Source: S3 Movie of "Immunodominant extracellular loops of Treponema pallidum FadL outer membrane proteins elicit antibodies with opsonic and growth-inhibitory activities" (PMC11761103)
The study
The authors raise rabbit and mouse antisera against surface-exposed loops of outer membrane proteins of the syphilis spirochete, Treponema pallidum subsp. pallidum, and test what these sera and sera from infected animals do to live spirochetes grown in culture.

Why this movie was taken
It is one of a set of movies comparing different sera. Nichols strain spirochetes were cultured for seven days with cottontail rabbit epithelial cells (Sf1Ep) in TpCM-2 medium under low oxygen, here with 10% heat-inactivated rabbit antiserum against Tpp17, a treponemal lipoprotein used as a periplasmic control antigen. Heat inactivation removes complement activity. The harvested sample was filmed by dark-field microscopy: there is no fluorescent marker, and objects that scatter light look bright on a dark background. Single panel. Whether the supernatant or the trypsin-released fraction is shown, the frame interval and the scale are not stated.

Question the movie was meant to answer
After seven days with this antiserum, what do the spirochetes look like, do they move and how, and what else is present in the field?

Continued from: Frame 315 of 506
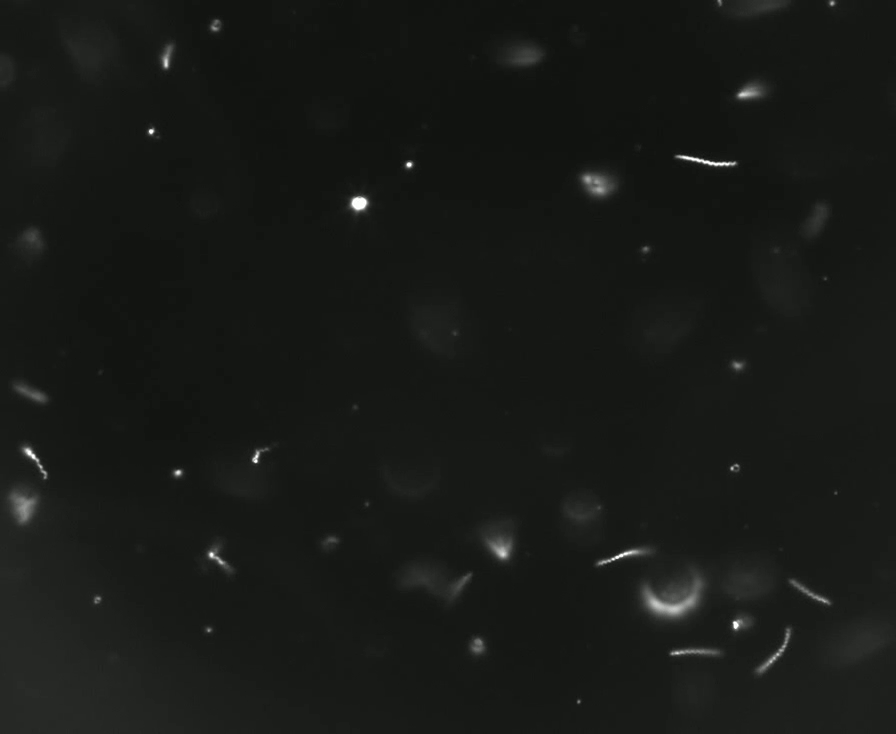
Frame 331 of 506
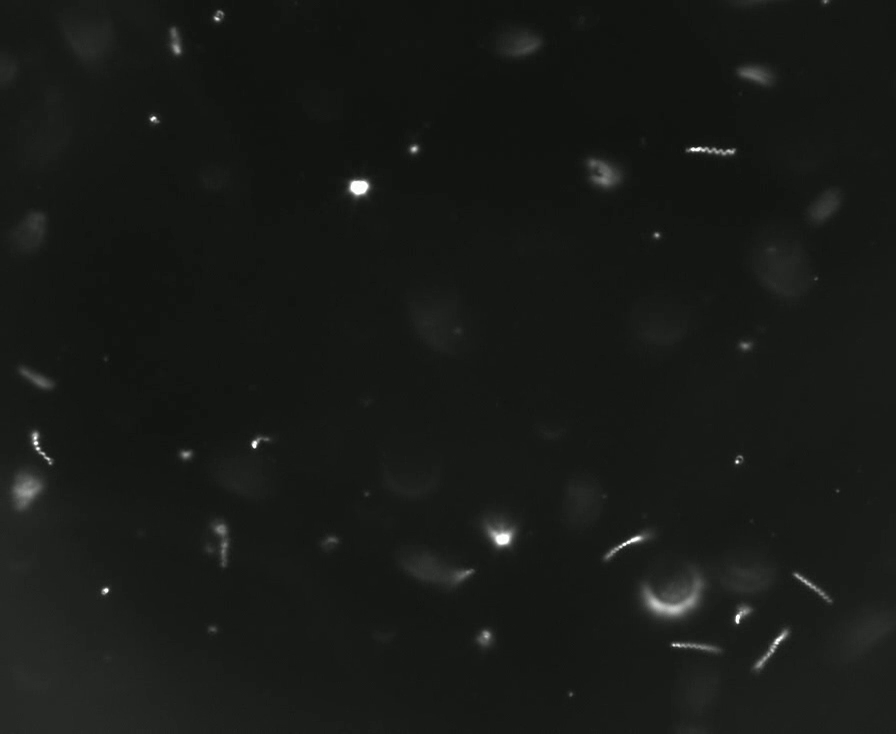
The spirochetes keep flexing in place, and the upper right cell changes its body wave as well as its bend. It flattens, dips, arches and straightens, and becomes clearly shorter while its zigzag turns grow taller and more widely spaced. Tilt would crowd the turns together rather than spread them, so the wave itself has probably altered. In spirochetes the body wave reflects a balance between two elastic parts, cell cylinder and periplasmic flagella [PMC7225975], so a shift in motor torque or flagellar position could produce this; rotation may add to the clearer view.

The left-edge cell re-bends at its upper end while its lower half keeps distinct turns. The tangled cell's spots close up again as its tail shortens; this repeated change fits a coil or fold tightening or turning, although damage is not excluded. The lower left cell opens from its V as its lower arm swings down, and the short spirochete in the lower right group again shows a hooked strand.

The cell beside the blurred crescent is carried along while still turning, and its outer end now shifts about as far as nearby particles. Flexing again suggests energised periplasmic motors, but no cell shows directed swimming.

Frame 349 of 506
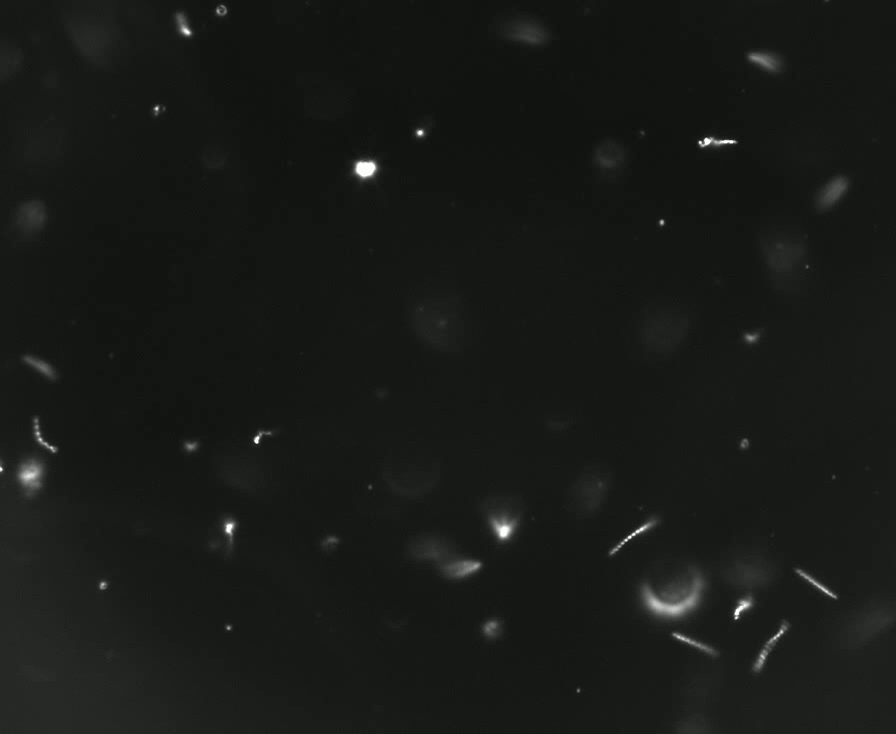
The spirochetes keep flexing in place, and the upper right cell now folds at one end. It arches, dips with its left end raised and straightens into an even zigzag; then that end hooks down and draws into a bright knot while the rest stays straight. The knot is probably a tight polar fold, which fits torque from motors near that pole, although local tilt could add to the shortening. It formed from a regular wave within moments, so such a knot need not mean damage.

In the lower right group, the kinking cell curves, kinks sharply and eases into a shallow S. One neighbour mainly pivots and another stays straight, so activity remains uneven. The cell beside the crescent straightens, its turns now distinct.

The lower left cell bends along its length, then becomes a bright point with a short tail, probably folding or tipping end-on. The left-edge cell holds its bend, its upper turns only fading and returning. Displacements still match the drift, so no swimming is evident.

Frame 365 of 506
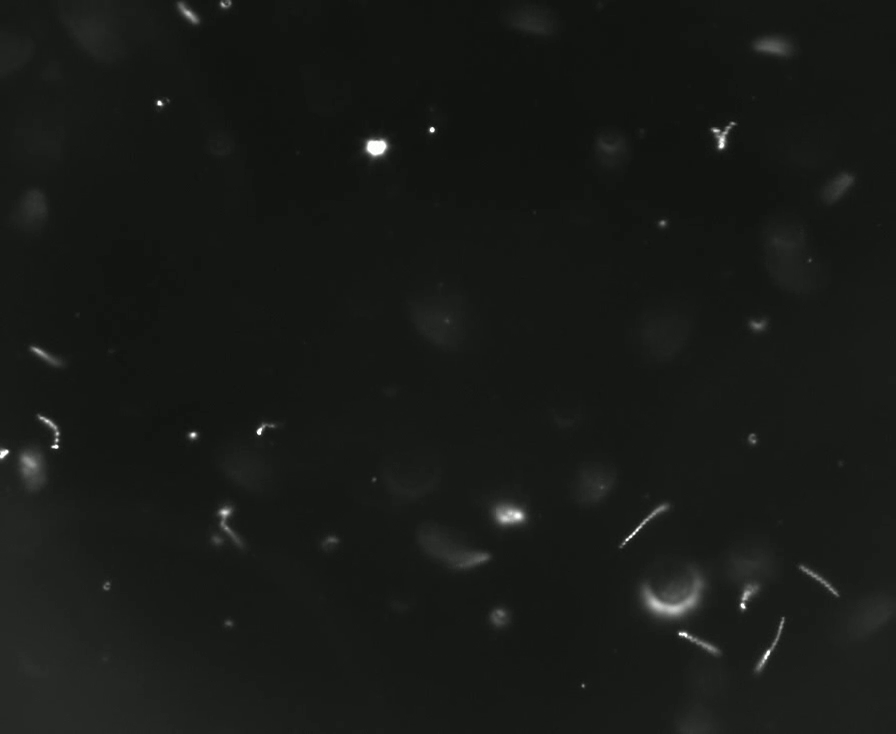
The spirochetes keep flexing in place, and the upper right cell undoes its polar knot, confirming that this was a reversible fold. The knotted end draws the body into a compact shape, then opens through a hook into a straight, regular zigzag; soon afterwards the cell folds sharply at mid-body into a V. Rebuilding the wave between two folds at different sites suggests an elastic cylinder driven by working periplasmic motors.

The left-edge cell reverses its bend: its L straightens, then the body arches the opposite way with distinct turns. Rolling of a curved cell could contribute. The lower left cell reopens from a bright point into a kinked strand, so it had been folded or end-on, not rounded up. In the lower right group, the kinking cell curves and straightens, while its neighbours bend only slightly.

The tangled cell holds its hooked, thick-ended form as it drifts, so local damage remains possible. No cell shows directed swimming.

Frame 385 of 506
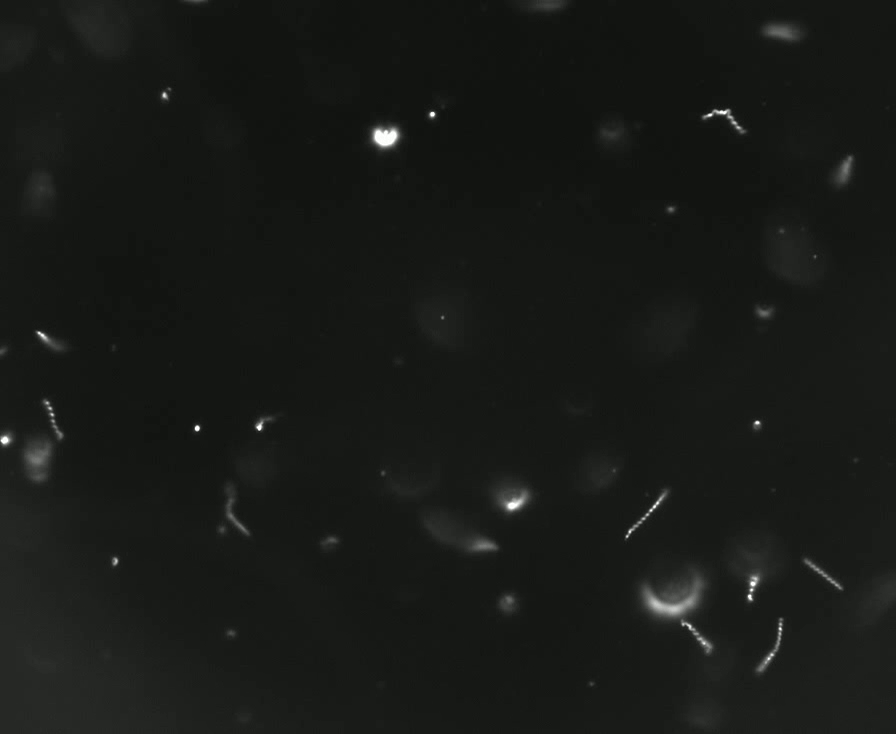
The spirochetes keep flexing in place, and the upper right cell now folds completely and reopens with its bend reversed. Its V closes into a compact knot, springs out into a kinked strand, then arches the opposite way, unbends partly and arches again with distinct turns on both arms. Such rapid refolding with the wave retained again favours working periplasmic motors and an elastic cylinder, although rolling of the bent cell could help reverse the arch.

The lower left cell opens from a bright-ended fold into a kinked strand, shortens into a hook and reopens. The left-edge cell stays arched for most of the interval, then straightens with its turns sharply visible. In the lower right group, the kinking cell bends again at mid-body, its neighbour near the crescent curves and pivots, and the third stays straight.

The compact body there now shows a short row of turns, strengthening its identification as a folded or tilted spirochete. The tangled cell barely changes shape. Displacements still match the particle drift, so no swimming is evident.

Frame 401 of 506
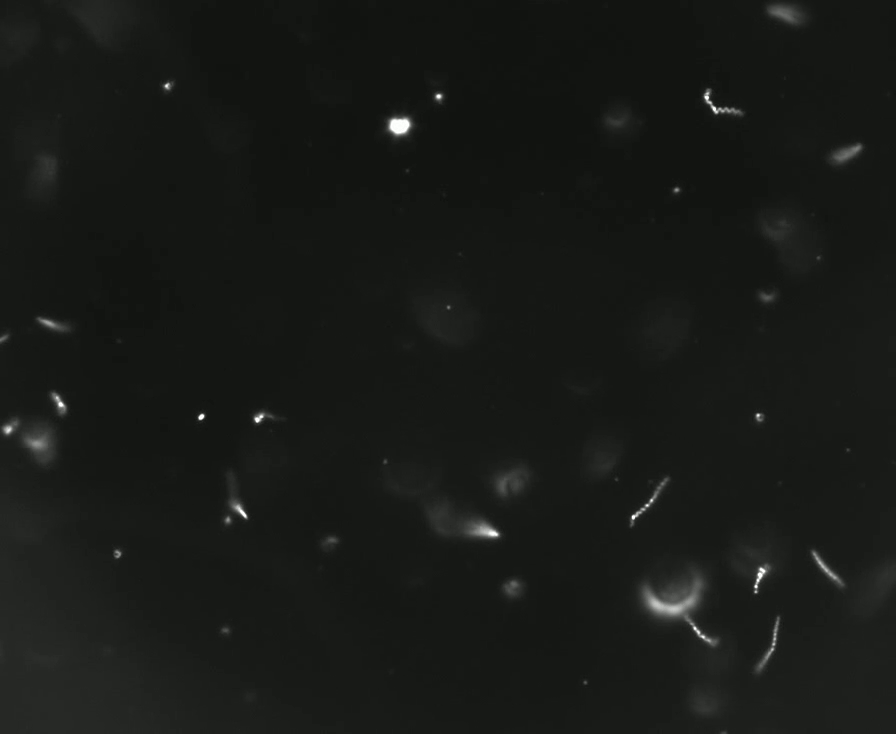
The spirochetes keep flexing in place, and the upper right cell now reverses its bend repeatedly. Its arch becomes an upturned left arm and flattens, then arch and upturn alternate twice more while the fine turns persist. Because much the same bend returns on opposite sides, rolling of a bent cell deserves more weight than earlier notes gave it. Rolling or active bending this fast exceeds the slow drift and probably needs working periplasmic motors.

The left-edge cell hooks at its lower end, draws into a bright knot and begins to reopen, so the knot is a fold rather than rounding up. The lower left cell hooks and unfolds, ending with one end sharp and the other blurred, probably tilted through the focal plane.

In the lower right group, the kinking cell bends and straightens, and two cells that began straight end gently curved. The tangled cell's tail swings as its thick end separates into spots. No cell clearly outruns the drift, so swimming is not evident.

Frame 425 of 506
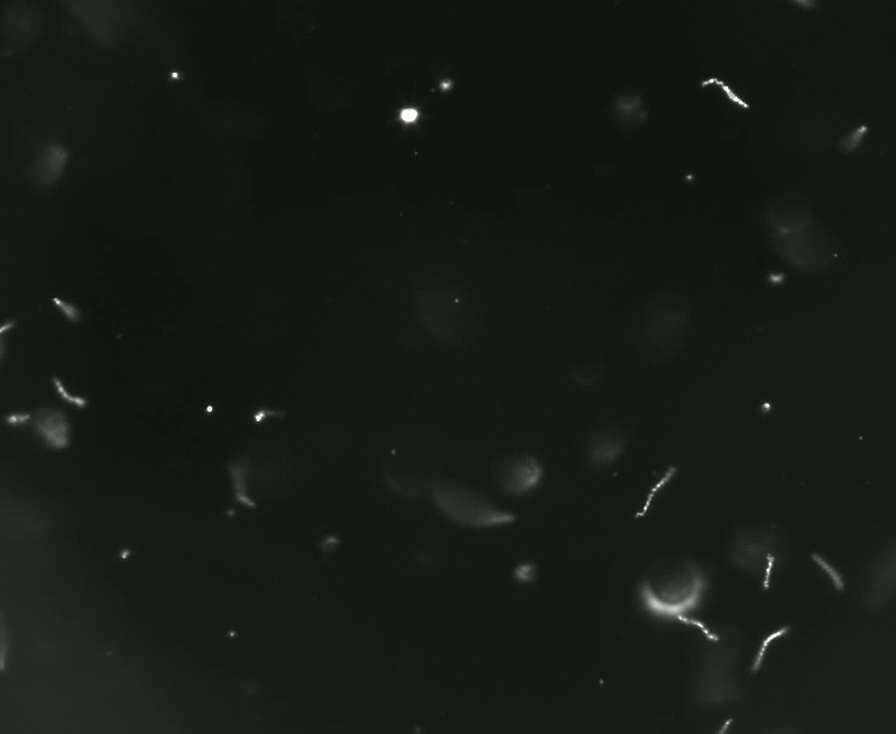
The spirochetes keep flexing in place, and the upper right cell breaks its regular alternation to hold one bend. Its upturned left arm swings once through a shallow arch, returns and then stays up for over ten frames while the other arm keeps an even zigzag, before the body flips into an arch within a few frames. This pause and quick switch fit motor torque acting on an elastic cylinder, with rolling of a bent cell still possible.

The left-edge cell opens fully from its knot, arches, straightens and curves the opposite way, confirming a reversible fold. In the lower right group, the kinking cell briefly shortens with one bright end, then swings that end out; its neighbour beside the crescent takes an S shape. The short spirochete near them opens into a row of turns.

The tangled cell hardly changes shape and now lags behind a nearby drifting particle, so it may be touching the glass or lying in slower fluid. The spirochete entering at the lower edge moves with the drift; no cell clearly swims.

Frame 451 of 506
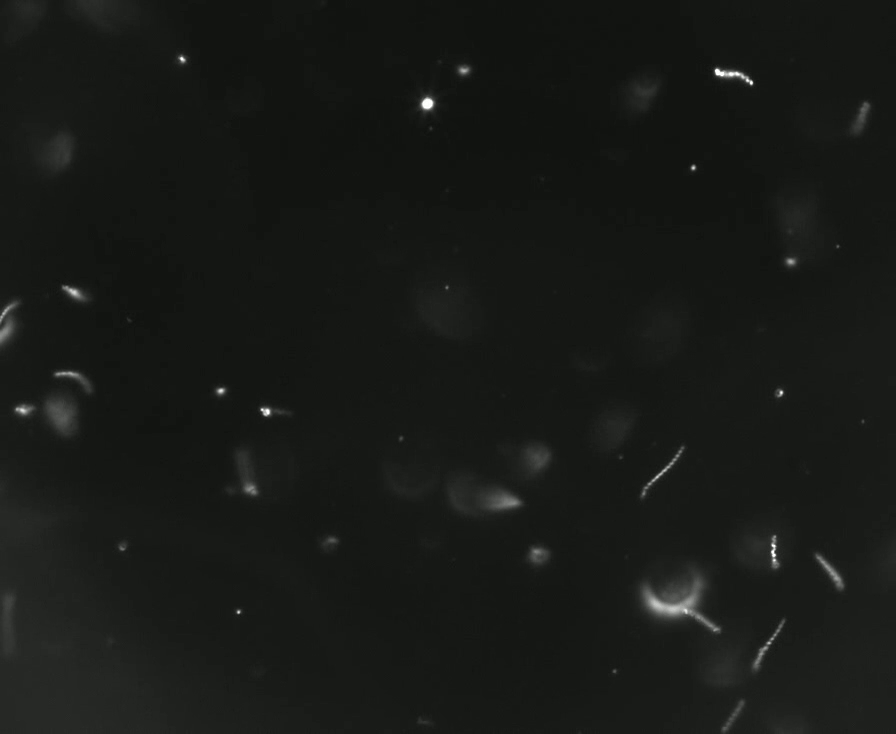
The spirochetes keep flexing in place, and the upper right cell reverses its bend in stages rather than in one flip. Its arch straightens, the left arm then rises gradually into a sharp dip, and the body switches back to a shallow arch with a bright, shortened left end. A slow build-up and quick release fit motor torque loading an elastic cylinder, although rolling of a bent cell remains possible.

The left-edge cell straightens, hooks at its lower end and becomes an arch. In the lower right group, the kinking cell bows the opposite way and then recovers a straight, regular wave. Its lower end stays nearly fixed while particles drift past, so attachment there is likely but unproven. The neighbour beside the crescent hooks at its outer end, then straightens.

The tangled cell still lags the particle beside it and keeps its bright end, so damage remains possible. Cells in the drift move about as far as particles; none clearly swims.

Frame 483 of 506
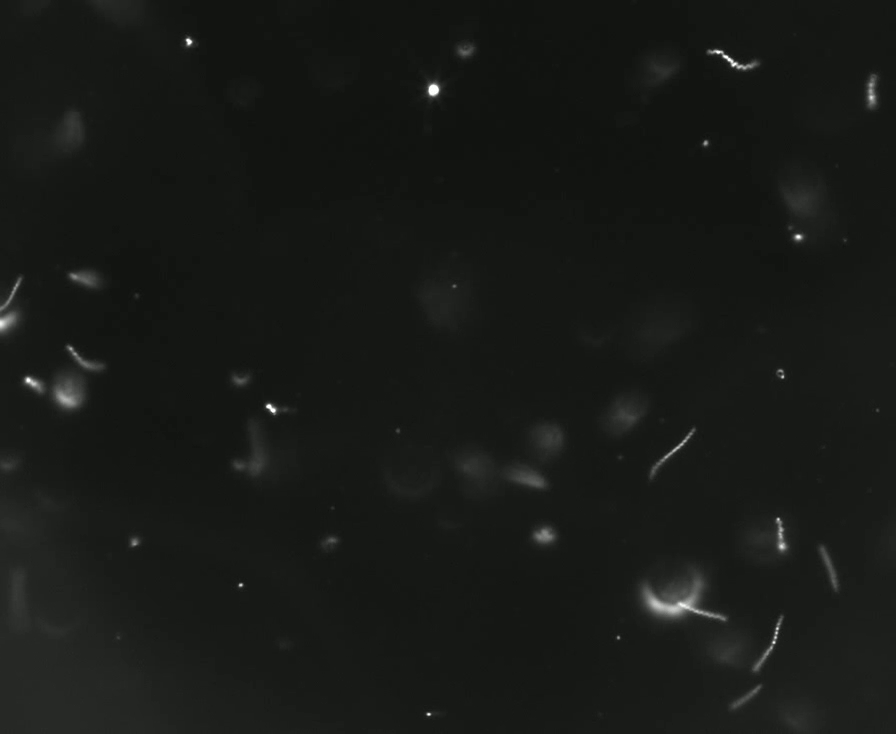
The spirochetes keep flexing in place, and the upper right cell resumes a regular, strong alternation. A V with both arms up turns into an arch and back about every six or seven frames, five times in this interval, and the body passes between them through a blurred, straighter form or an S, as it does near the end. So regular a beat suits rotation of a bent cell, but an S is hard to get by rolling one simple bend. The two ends therefore probably bend out of step, as torque from motors near both poles could cause.

The left-edge cell goes more slowly from arch through straight to the opposite curve, so rolling remains possible there. In the lower right group, the kinking cell curves and kinks at mid-body while its lower end again stays put against the drift, strengthening the case for attachment. Its straight neighbour tilts and curves only slightly, and its lower end also lags the drift.

The tangled cell still lags the nearby particle; its thick end shows two spots, so a fold or local damage remains unresolved. Drifting cells move about as far as particles, with no clear swimming or lysis visible.

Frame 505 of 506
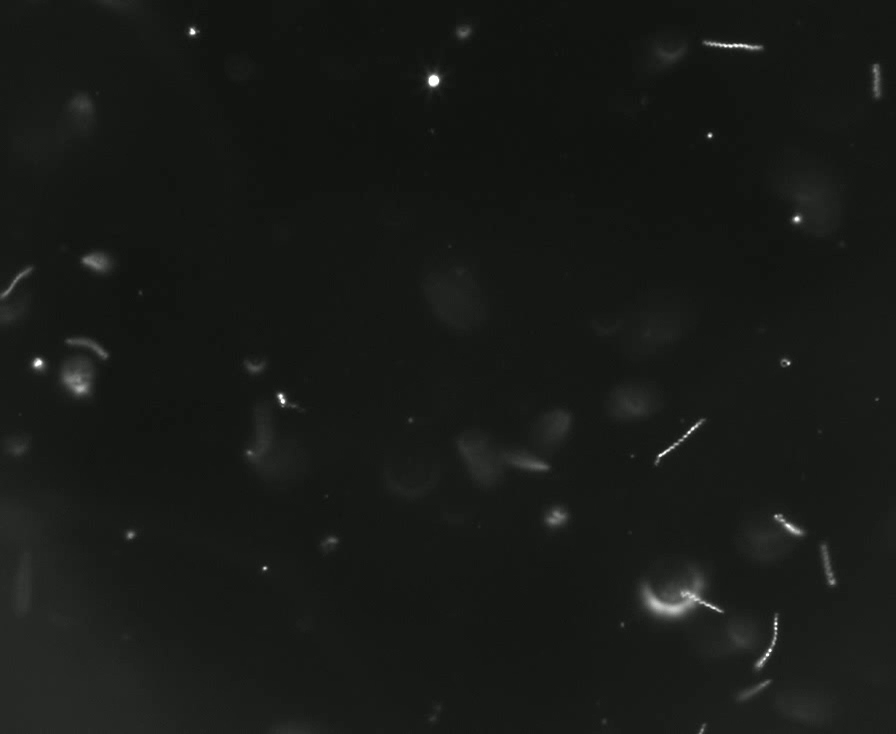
The spirochetes flex to the end, and they regain the regular body wave after bending. The upper right cell's S becomes a shallow dip, then the body straightens and ends as an even zigzag, longer again and with fine, close-set turns, so its shorter, coarser wave was reversible. The left-edge cell reverses more slowly, from one curve through straight to the opposite arch, so rolling remains possible there. The kinking cell in the lower right folds sharply near its lower end, then reopens into a curve, still held at that end. Another short cell at the left edge shrinks to a bright point, probably folding or tipping end-on.

The tangled cell keeps its two bright spots and thin tail, so fold or local damage stays unresolved.

After seven days in Tpp17 antiserum, most resolvable spirochetes are thus well formed, single and flexing, among debris, with no lysis or clear swimming seen. *T. pallidum* is known to travel poorly in thin fluid, so lack of headway need not mean injury. This fits Tpp17 being shielded beneath an intact outer membrane, though comparison with other sera is needed.

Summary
*Treponema pallidum* is known to move by turning flagella enclosed in its periplasm, which rotate and bend the wave-shaped cell. Here the spirochetes spent visible motion on flexing in place. By frame 49 several kinked and straightened, and by frame 193 two contorted cells had opened into regular strands. The upper right cell rocked with a steady beat, a bend returning about every four frames between frames 243 and 281. Its wave then shortened and coarsened (frames 315–345), it folded into a knot, reopened and folded again (frames 349–385), and it alternated strongly every six or seven frames (frames 385–401 and 455–485). It ended as an even zigzag. This recovery suggests an elastic cylinder with working motors, although rolling may explain the steadiest reversals. Activity was uneven: some cells bent only slightly. Fluid flow explains most displacement, including a surge at about frames 46–66 and a partial reversal near frame 105. The frame interval is not stated, so no rates per second can be given.

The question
The movie answers this partly. After seven days in Tpp17 antiserum, most resolvable spirochetes are single and slender with regular turns (frames 1, 193, 505), and several flex vigorously and reversibly. I saw no clear directed swimming and no lysis. Bright particles, irregular debris and out-of-focus bodies share the field; some compact bodies proved to be folded or tilted spirochetes, including a short beaded one that condensed near frame 57 and reopened by frame 243. One tangled cell kept a thick, bright end and thin tail; fold, damage or an attached particle are all possible.

The companion films support a control-like result. Normal rabbit serum shows about as many in-focus slender bodies (about 14 per frame, against about 12 here), with similar flexing. The immune rabbit serum and BamA-loop serum fields hold only three or four, and the four cells measured there change their bend at least five times less from frame to frame. These are single fields with unstated frame intervals, so they do not replace counts. The contrast fits Tpp17 being shielded beneath an intact outer membrane, but the movie cannot show antibody access, viability or growth.

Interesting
1. The upper right cell reversed its bend with a regular beat that slowed from about four to six or seven frames, and passed through an S (frame 483). In a model for spirochetes with motors at both ends, motors turning in the same direction twist the cell without swimming [PMC7225975], which might explain flexing in place. Confidence is high in the beat, within the limits of frame sampling, and low in the cause, because steady rolling of a bent cell would look similar. Fast three-dimensional imaging would help.

2. The kinking cell kept one end within about a twentieth of its body length through the whole movie, while in-focus particles drifted three body lengths or more and its other end swung freely. A neighbour's lower end also stayed put at times (frames 193–253 and 397–457). These cells are probably attached to the glass near one pole, perhaps through surface adhesins. Confidence is high for a held end and low for the molecule. Controlled flow over coated and passivated glass, with adhesin-blocking antibodies, would help.

3. The upper right cell shortened by about a fifth while its turns became taller and wider apart (frames 315–345), just before its tightest folding, and it recovered by frame 505. Tilt would not spread the turns, so flagella and cylinder may have shifted their mechanical balance. Confidence is moderate, from one cell. Labelled flagella or high-resolution imaging of body shape and motor activity together could test this.

